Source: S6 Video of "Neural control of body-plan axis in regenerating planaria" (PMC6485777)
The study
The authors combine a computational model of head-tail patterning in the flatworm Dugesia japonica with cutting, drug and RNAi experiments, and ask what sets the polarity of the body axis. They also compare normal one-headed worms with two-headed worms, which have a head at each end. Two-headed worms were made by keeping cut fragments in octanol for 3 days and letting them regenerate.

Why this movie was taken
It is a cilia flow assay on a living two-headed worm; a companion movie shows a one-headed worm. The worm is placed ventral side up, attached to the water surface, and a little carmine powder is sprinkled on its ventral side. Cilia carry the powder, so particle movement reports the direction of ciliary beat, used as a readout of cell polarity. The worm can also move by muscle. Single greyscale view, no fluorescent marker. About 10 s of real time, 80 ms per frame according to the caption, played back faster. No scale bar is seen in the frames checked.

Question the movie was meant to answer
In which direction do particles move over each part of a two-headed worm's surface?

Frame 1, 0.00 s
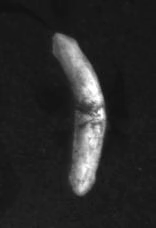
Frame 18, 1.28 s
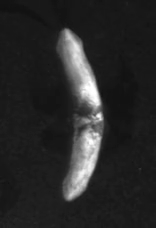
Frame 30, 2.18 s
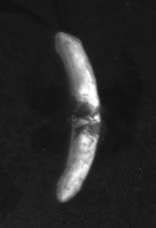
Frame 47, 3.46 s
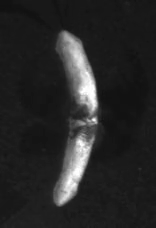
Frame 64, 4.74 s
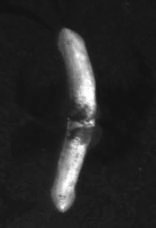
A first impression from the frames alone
Ciliary transport reverses across a very narrow boundary that carmine never crosses. Seen: grains from each head travel toward mid-body and stop on opposite sides of a thin pale strip. The strip stays clear for 10 s while both piles widen, and no grain is followed across it. Inference: tailward cell polarity may flip over a very short distance, with a line of weak, disordered or sideways-beating cells, and not fade gradually over the trunk. The strip could instead be a fold, a mucus ridge compressed by the two flows, a scar or the mouth region. Because the assay piles carmine there, it hides the very cells that would tell these apart.

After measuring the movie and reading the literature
Two-headed worm's surface flows collide and jam mid-body
In the one two-headed flatworm filmed, dye grains carried from each head slow steadily toward the middle and mostly jam at the edge of a growing pile, so the clear strip inside the pile cannot show how abruptly the cilia change direction.

The question is whether the clear strip in the middle of this two-headed worm marks a very sharp flip in ciliary direction. The decisive tests, rinsing and cell-by-cell rootlet mapping, cannot be run on this movie. What can be said is that transport reverses, and that the strip does not show how sharply.

In one worm, carmine streaks run toward mid-body from both heads and none crosses in three of three lanes. A pale strip persists in all frames, near 0.53 of body length. The core observation holds.

Two details change its meaning. First, grains mostly halt at the outer edge of carmine already piled up, and that edge spreads. The extrapolated stall point moved outward in four of four lane-sides that could be fitted early and late; two more could not be compared, and one sparse late fit disagreed. Transport slowed at 26 of 26 fixed distances, most strongly near the pile. Allowing roughly for body stretch, seven of eight near positions still slowed and one reversed. Cell polarity should not shift in ten seconds; a growing jam should. Absence of crossing therefore tests little. Early motion to about 12-14 px on each side bounds the reversal only to about 14% of body length, although one uncertain track came within 5.5 px.

Second, grains slow almost in proportion to distance from the strip. Processed the same way, the single one-headed worm shows nearly constant speed along its trunk in the first half of its movie; its second half is slower and patchy. With one worm of each kind, the contrast is suggestive. It could reflect fading ciliary drive, or two flows compressing a shared slime sheet. I favour compression because the stall point follows the pile and lines inside the confluence draw together while body marks outside spread. Cause and slime are inferred, not seen.

The strip dims, and narrows in two of three lanes; the third, where two lobes merge, widens. Trapped slime fits best, but its steady body position leaves a fold, scar or mouth region open. In the one-headed worm transverse carmine edges form too, and simply travel tailward.

The source paper already plots the convergence (Fig 7E), says an earlier study saw bipolar flow, and notes slime and powder build-up. Its averaged flow map gives no boundary width, and limited searches found none elsewhere. What remains new is a speed profile and an upper bound from one animal. Sparse beads on a freshly rinsed worm, with rootlets mapped across mid-body, would decide it.

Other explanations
1. Very narrow reversal line of cells under the strip (about 15%). For: opposed motion on both sides; one track ended 5.5 px away. Against: most grains jam before reaching it, so absence of crossing is no test. Clear early motion to about 12-14 px each side bounds the transport reversal at about 25 px, roughly 14% of body length.
2. Ciliary drive or alignment fades gradually over the trunk (about 20%; can coexist with jamming). For: near-linear slowing over about 50 px, absent in early S5. Against: the zero-speed point moves outward with the pile within 10 s, and compression of one slime sheet gives the same profile. Neither cause is tested directly.
3. Scar, mouth region or muscular fold (about 25%, may coexist). For: steady body fraction. Against: brightness and width change; Fig 7E shows a dark line, not a clear pale strip, at the confluence, though it may be another worm or moment.
4. Imaging or splice artefact (<3%): the strip follows the moving body; frame differences are smooth.

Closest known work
Nearest opened paper: PMC6485777 (source). Same: convergent flow meeting at mid-body in a two-headed worm (Fig 7E). Left over: speed-distance profile, outward-moving stall point and a bound on reversal width, all from 1 worm. It says bipolar flow was reported earlier by its ref 56, which I could not identify or open. PMC4799839 (opened): planarian cilia beat within mucus, basal feet set beat direction, planar polarity pathway involved; no two-headed worms in passages read. It cites Almuedo-Castillo 2011 on Dishevelled and polarity (not opened). PMC5450325 (opened): structured slime over the ciliated surface; no carmine assay in passages read. PMC5743782 and PMC5469732 (search openings only): double-headed worms. Nine searches found no measured reversal width; a weak negative.

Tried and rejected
First strip peak locked onto trunk brightness (0.63-0.67, erratic widths); redone by lane. Strip texture decays like the piles (0.59 versus 0.52-0.59 at the last frame), so it does not separate slime from tissue. Automatic grain tracks merged and latched onto fixed marks; only the closest approach is quoted. Splice or drift rejected. Same-pipeline control on scaled S5 run after the first draft: early half clean, late half noisy.

